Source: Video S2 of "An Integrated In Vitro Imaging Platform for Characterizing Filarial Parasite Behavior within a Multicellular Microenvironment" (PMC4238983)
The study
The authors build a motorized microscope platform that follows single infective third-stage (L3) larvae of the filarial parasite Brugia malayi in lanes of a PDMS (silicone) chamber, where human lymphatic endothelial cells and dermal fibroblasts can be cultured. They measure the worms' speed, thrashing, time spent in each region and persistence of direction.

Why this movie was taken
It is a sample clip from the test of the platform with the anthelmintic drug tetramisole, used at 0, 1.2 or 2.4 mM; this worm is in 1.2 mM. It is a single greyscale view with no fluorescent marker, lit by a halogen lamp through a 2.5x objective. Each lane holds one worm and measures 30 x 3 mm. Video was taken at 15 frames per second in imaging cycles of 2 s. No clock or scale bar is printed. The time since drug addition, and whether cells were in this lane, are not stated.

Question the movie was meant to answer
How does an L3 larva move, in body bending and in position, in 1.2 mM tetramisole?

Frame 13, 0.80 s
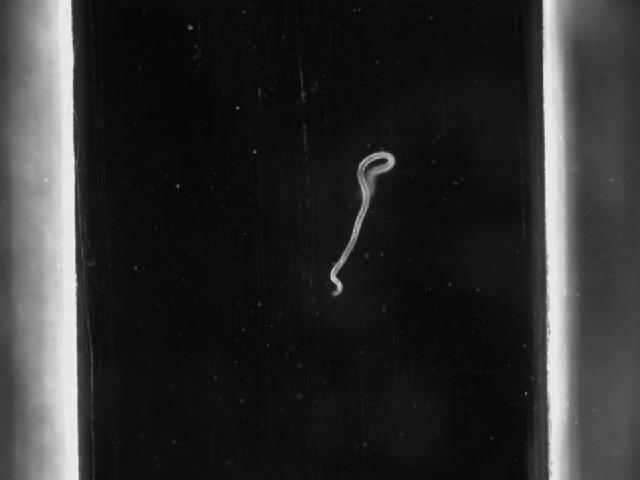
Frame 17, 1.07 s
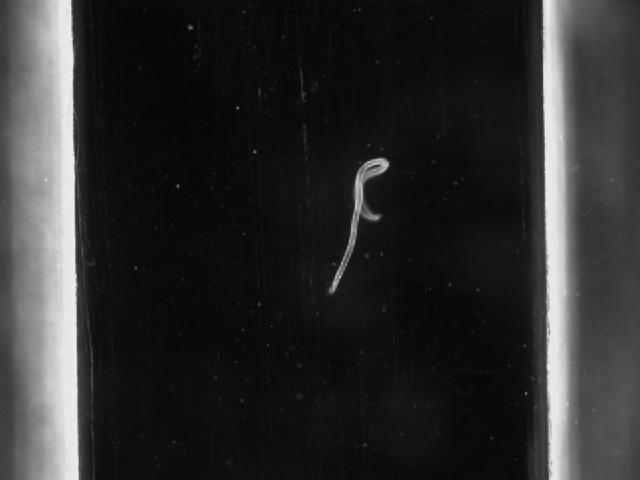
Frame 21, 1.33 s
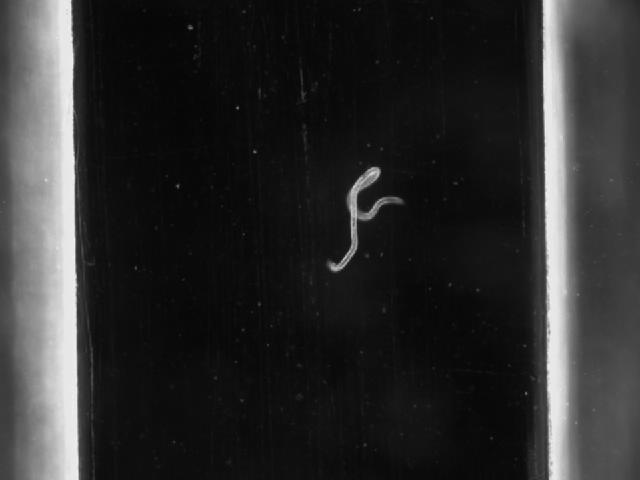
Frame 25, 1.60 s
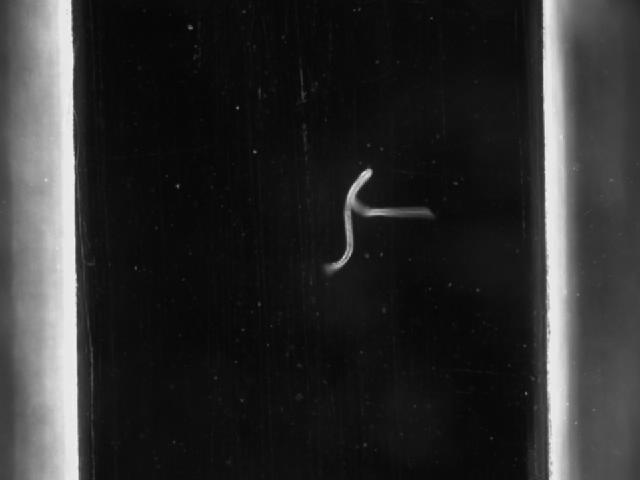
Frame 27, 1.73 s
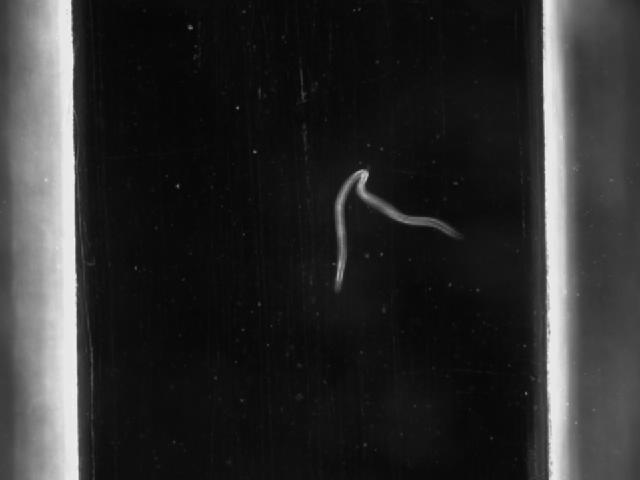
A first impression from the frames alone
For about 0.3–0.4 s the larva threads its body through a bend that stays fixed in the lane, as if following a track with almost no slip. Seen in frames: from about 1.13 to 1.47 s the bend near the far end stays within roughly 0.03 mm in the lane. Meanwhile the far tip is drawn in by about 0.2 mm (1.07–1.40 s) and the short-arm end advances by about 0.2–0.3 mm, both near 0.6 mm/s, close to the speed at which bends move along the body. The far-end kink at 0.40–0.73 s also stays nearly in place while the tip draws in. Established knowledge: an undulating worm in free liquid normally slips, so its waves move backward in the lane; near-stationary bends are typical of crawling on or through something that resists sideways motion. Inference: this worm may be gripping the lane floor, a gel or a cell layer with its in-focus part while the out-of-focus end swims free, so it would be mixing two gaits. The notes saw the feeding-through but did not draw out what it implies about grip, and the background does not say whether cells were present.

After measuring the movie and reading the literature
Nearly fixed bends do not prove grip
In one two-second clip, a drugged filarial larva slides part of its body through bends that barely move in the lane, but a simple drag model predicts nearly the same fixed bends with or without grip, so gripping the floor is neither shown nor excluded.

What could not be tested comes first. One view without depth cannot show floor contact; cell status is unknown; neither companion movie allows a slip measurement. Everything below is one worm in one clip.

The larva is folded: a long arm runs down the lane, a hairpin lies at the top, and a shorter arm emerges to the right. Near-fixed bends are real, in 3 of 3 bends measured. The lower bend stays within about 6 px (0.04 mm) in frames 17-24 while 18-19 px of body pass it, mostly in the first 0.2 s. The U bend on the short arm drifts at most 13 px while 57 px of body appear beyond it. The earlier kink drifts about 5 px in frames 9-12 while 20 px pass, though it was sliding before that. The background is still. The track picture is incomplete, however: the lower tip ends 16-19 px off the body's earlier path, so its retreat is in good part a sideways curl, and blur and a length 8-10% short point to some tilt. A texture test for sliding was inconclusive.

Does a fixed bend mean grip? I placed the measured shapes of frames 17-24 as a worm free of outside force would sit, for different ratios of sideways to lengthwise drag. The lower bend would spread 7.4 px in free liquid (ratio 1.5) and 8.0 px with firm grip (30); the film shows 8.2. The U bend gives 14.0 and 10.3 against 12.8. In this episode a fixed bend is uninformative. This was run with one alignment of body points only, and not for the earlier kink.

Fitting the ratio is less clear. Two of three alignments give about 3-4 in the track window; the third gives about 10. Across the two windows the order reverses: 3 then 4, 3-4 then 5-7, or 10 then 5. A gait change is therefore neither shown nor excluded. Free-liquid drag was chosen in 0 of 200 noisy repeats and a ratio of 10 or more in 8 of 200, so some extra traction, for example from a nearby floor, is plausible but inferred. Sideways motion was relatively smaller in the track window, which favours the reader.

The paper's tetramisole figure shows speed and thrashing only; the text mentions that floor grooves may add friction. Low-slip motion in liquid is known for C. elegans among posts (PMC2430527).

Verdict: observation partly confirmed; grip and mixed gait not supported by it, yet not ruled out.

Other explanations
1) Partial grip on floor grooves, collagen or cells (first reader). For: paper says the rough moulded floor may add friction to facilitate movement; short-tip anchor gives K about 10 in frames 17-24 against 5 later; free-liquid K=1.5 chosen in 0/200 noise draws; sideways/lengthwise motion ratio is lower in frames 17-24 (0.21-0.73) than 24-30 (0.41-1.48), a check. Against: fixed bends are predicted at every K tried; two of three anchors give K about 3-4; observed x shift is below the K=5 prediction. About 25%.
2) Projection through depth. For: blurred tip at 18-20 and length 8-10% short. Against: the long arm's loss is about the short arm's gain. About 5% as whole cause; likely a contributor.
3) The arms holding each other where they cross. Not testable in one view. About 5%.
4) Drug-stiffened bend. Against: the bend moves about 18 px along the body, so it is not a fixed body site; no drug-free slip measurement was possible. Under 5%.

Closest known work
Nearest opened: PMC2430527 (passages): C. elegans crawls on agar without slip, swims with great slip, and among posts joins fast swimming bends to low slip. Same: low slip of a worm in liquid. Differs: sustained, engineered posts, other species. PMC4277086 (opened, no slip values in the passages returned): swimming and crawling as a range. PMC9637769, PMC11775665, PMC11161659: search openings only. Left as new: only a 0.2-0.5 s description of near-fixed bends in one Brugia L3; none of ten title/abstract searches returned a paper on slip in this stage.

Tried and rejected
Texture kymograph of the long arm: correlation lags jump, so material sliding was not shown this way. First midlines cut off the hairpin, replaced. Curvature landmarks in checks chose the wrong lower bend in several frames, replaced by a check. Tangential/sideways rms ratio is lower in the track window, which favours the reader, but differs with anchor and with wave shape. S3 extents: left tip within 7 x 8 px, right bend moves 17 px in x over 2 s; no slip test. My first statement that the earlier kink was not fixed in its claimed window is withdrawn, as is my first statement that the fits exclude a change of gait.

